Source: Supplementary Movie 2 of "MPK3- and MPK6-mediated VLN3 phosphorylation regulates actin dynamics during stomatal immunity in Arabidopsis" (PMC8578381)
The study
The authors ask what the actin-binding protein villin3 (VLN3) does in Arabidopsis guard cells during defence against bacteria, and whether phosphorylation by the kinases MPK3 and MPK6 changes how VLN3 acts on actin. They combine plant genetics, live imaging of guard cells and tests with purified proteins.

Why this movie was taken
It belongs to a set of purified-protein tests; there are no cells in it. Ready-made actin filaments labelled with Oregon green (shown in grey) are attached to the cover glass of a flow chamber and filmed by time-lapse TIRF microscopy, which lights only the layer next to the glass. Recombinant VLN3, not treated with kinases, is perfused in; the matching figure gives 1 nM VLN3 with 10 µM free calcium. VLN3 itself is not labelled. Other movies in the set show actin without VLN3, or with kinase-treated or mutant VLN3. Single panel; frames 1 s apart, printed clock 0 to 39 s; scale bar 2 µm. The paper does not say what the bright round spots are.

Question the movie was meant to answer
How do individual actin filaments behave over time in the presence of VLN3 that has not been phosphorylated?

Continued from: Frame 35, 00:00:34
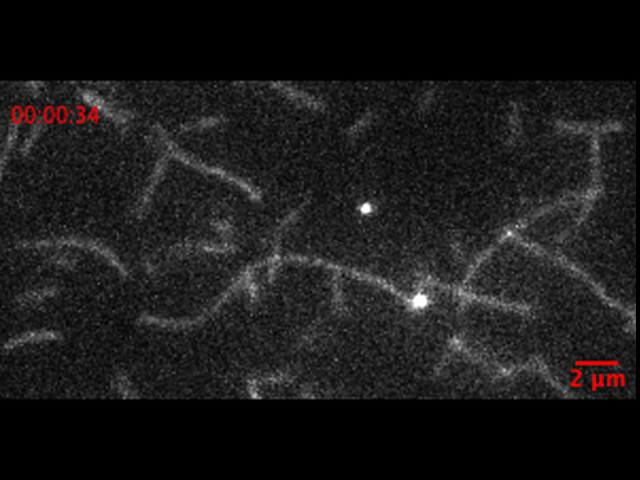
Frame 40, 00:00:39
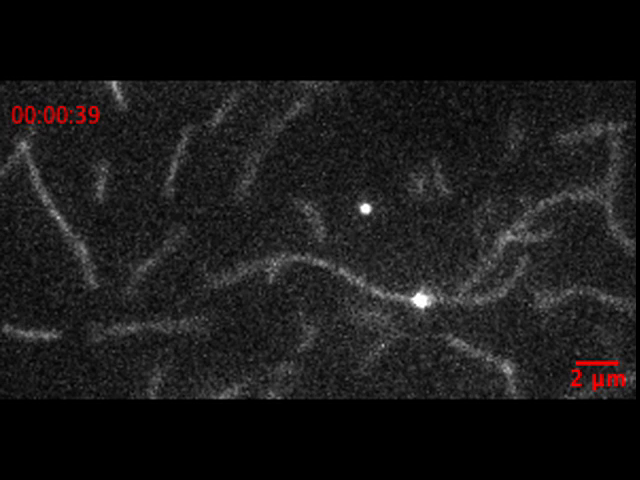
The long central filament, whole until now, is severed between 34 and 35 s. About 14 µm long before, it becomes an outer piece of about 5.7 µm and an inner one of about 9 µm, their ends over 2 µm apart. The sum matches the parent, so the helix broke internally, as expected of calcium-activated VLN3, though light damage needs the VLN3-free control. The outer piece then drifts at unchanged length for four seconds, unlike the dimming at 31 s, which reversed. The inner piece looks nearer 10.5 µm at 39 s, probably from an overlapping fragment rather than growth.

At right, a strand of about 7 µm becomes a 2 µm stub and a separate 5 µm piece in the last second: a probable cut, but no later frame confirms it. The stub stays at the T-junction, which still holds its place on the glass.

Two upper fragments line up at 38 s, then part, so they had not annealed. The short fragment near the crest keeps its lower end at the same spot on the glass while the severed filament moves across it, so a surface anchor explains their contact without a VLN3 link. Stable bundling remains unseen.

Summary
Actin filaments are helical polymers whose subunits can be lost from the ends or separated by a cut anywhere along the side. Here, loosely tethered filaments flex thermally while unlabelled VLN3 acts in 10 µM calcium. Four internal breaks stand out. A filament of about 14 µm became pieces of 9 and 5 µm by 1 s. The arrowhead filament, about 6.5 µm in view, split into two pieces of nearly 3.5 µm between 5 and 6 s. The first 9 µm fragment broke again between 16 and 17 s, into about 3.2 and 5.7 µm. The central filament, 14 to 15 µm, broke into 5.7 and 9 µm between 34 and 35 s. A fifth, beyond the large bright spot at about 1 s, is very likely: its 2.7 and 8.4 µm parts add up to the earlier 10.8 µm. One at right at 39 s is probable but unconfirmed. The pieces add up to the parent, and followed products pivot and drift with no measurable end loss. Most contacts between filaments form and release within seconds, so no stable bundle is seen.

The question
With unphosphorylated VLN3, individual filaments stay long for a time, then break abruptly at internal points, and fragments can break again. They do not visibly shorten from their ends, and the total filament length in view stays about the same while the label dims, probably by bleaching. Frames at 0–1, 5–6, 16–18 and 34–35 s show this best. In the VLN3-free movie, which contains activated MPK3, the main long filaments stay whole for the same 40 s and the authors mark no break, although actin there is brighter and denser. That makes light damage alone a weaker explanation and VLN3 severing the best one, but VLN3 itself is invisible and one control field is not a rate. Breaks are also marked when VLN3 is mixed with MKK5DD, and arrowheads appear on more frames when VLN3 is treated with activated MPK3 (14 of 40, against 6 here). This hints at stronger severing after phosphorylation, but arrowhead frames are not a count of cuts. Fragments entering and leaving the illuminated layer prevent a reliable severing rate from this field alone.

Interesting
First, strong bending did not predict cutting. The central filament survived an S-bend at 14 s and a sharp end bend at 22 s, while the arrowhead filament was nearly straight just before it broke. Cutting may depend more on VLN3 binding than on curvature. Confidence is low with so few events; map curvature at many breaks, with labelled VLN3.

Second, cut ends often realigned, as beyond the large bright spot at 5, 7 and 8 s, but separated again. VLN3 might cap new barbed ends and so prevent rejoining, though brief contact explains it equally well. Stable fragment length does not show capping, because normal end loss could be too slow to see here. Confidence is low; add differently labelled monomers and see whether new barbed ends grow.

Third, the longest-lived contacts sit at points fixed to the glass. The T-shaped junction at right jumped about 1 µm between 18 and 20 s, then kept its place to within about 0.2 µm up to 39 s while its arms moved. The short fragment under the central filament pivots on one fixed end from about 10 s, and the filament at lower right folds on another fixed point. Surface anchors therefore explain these apparent crosslinks at least as well as VLN3 does. Labelled VLN3 and gentle flow would separate the two.

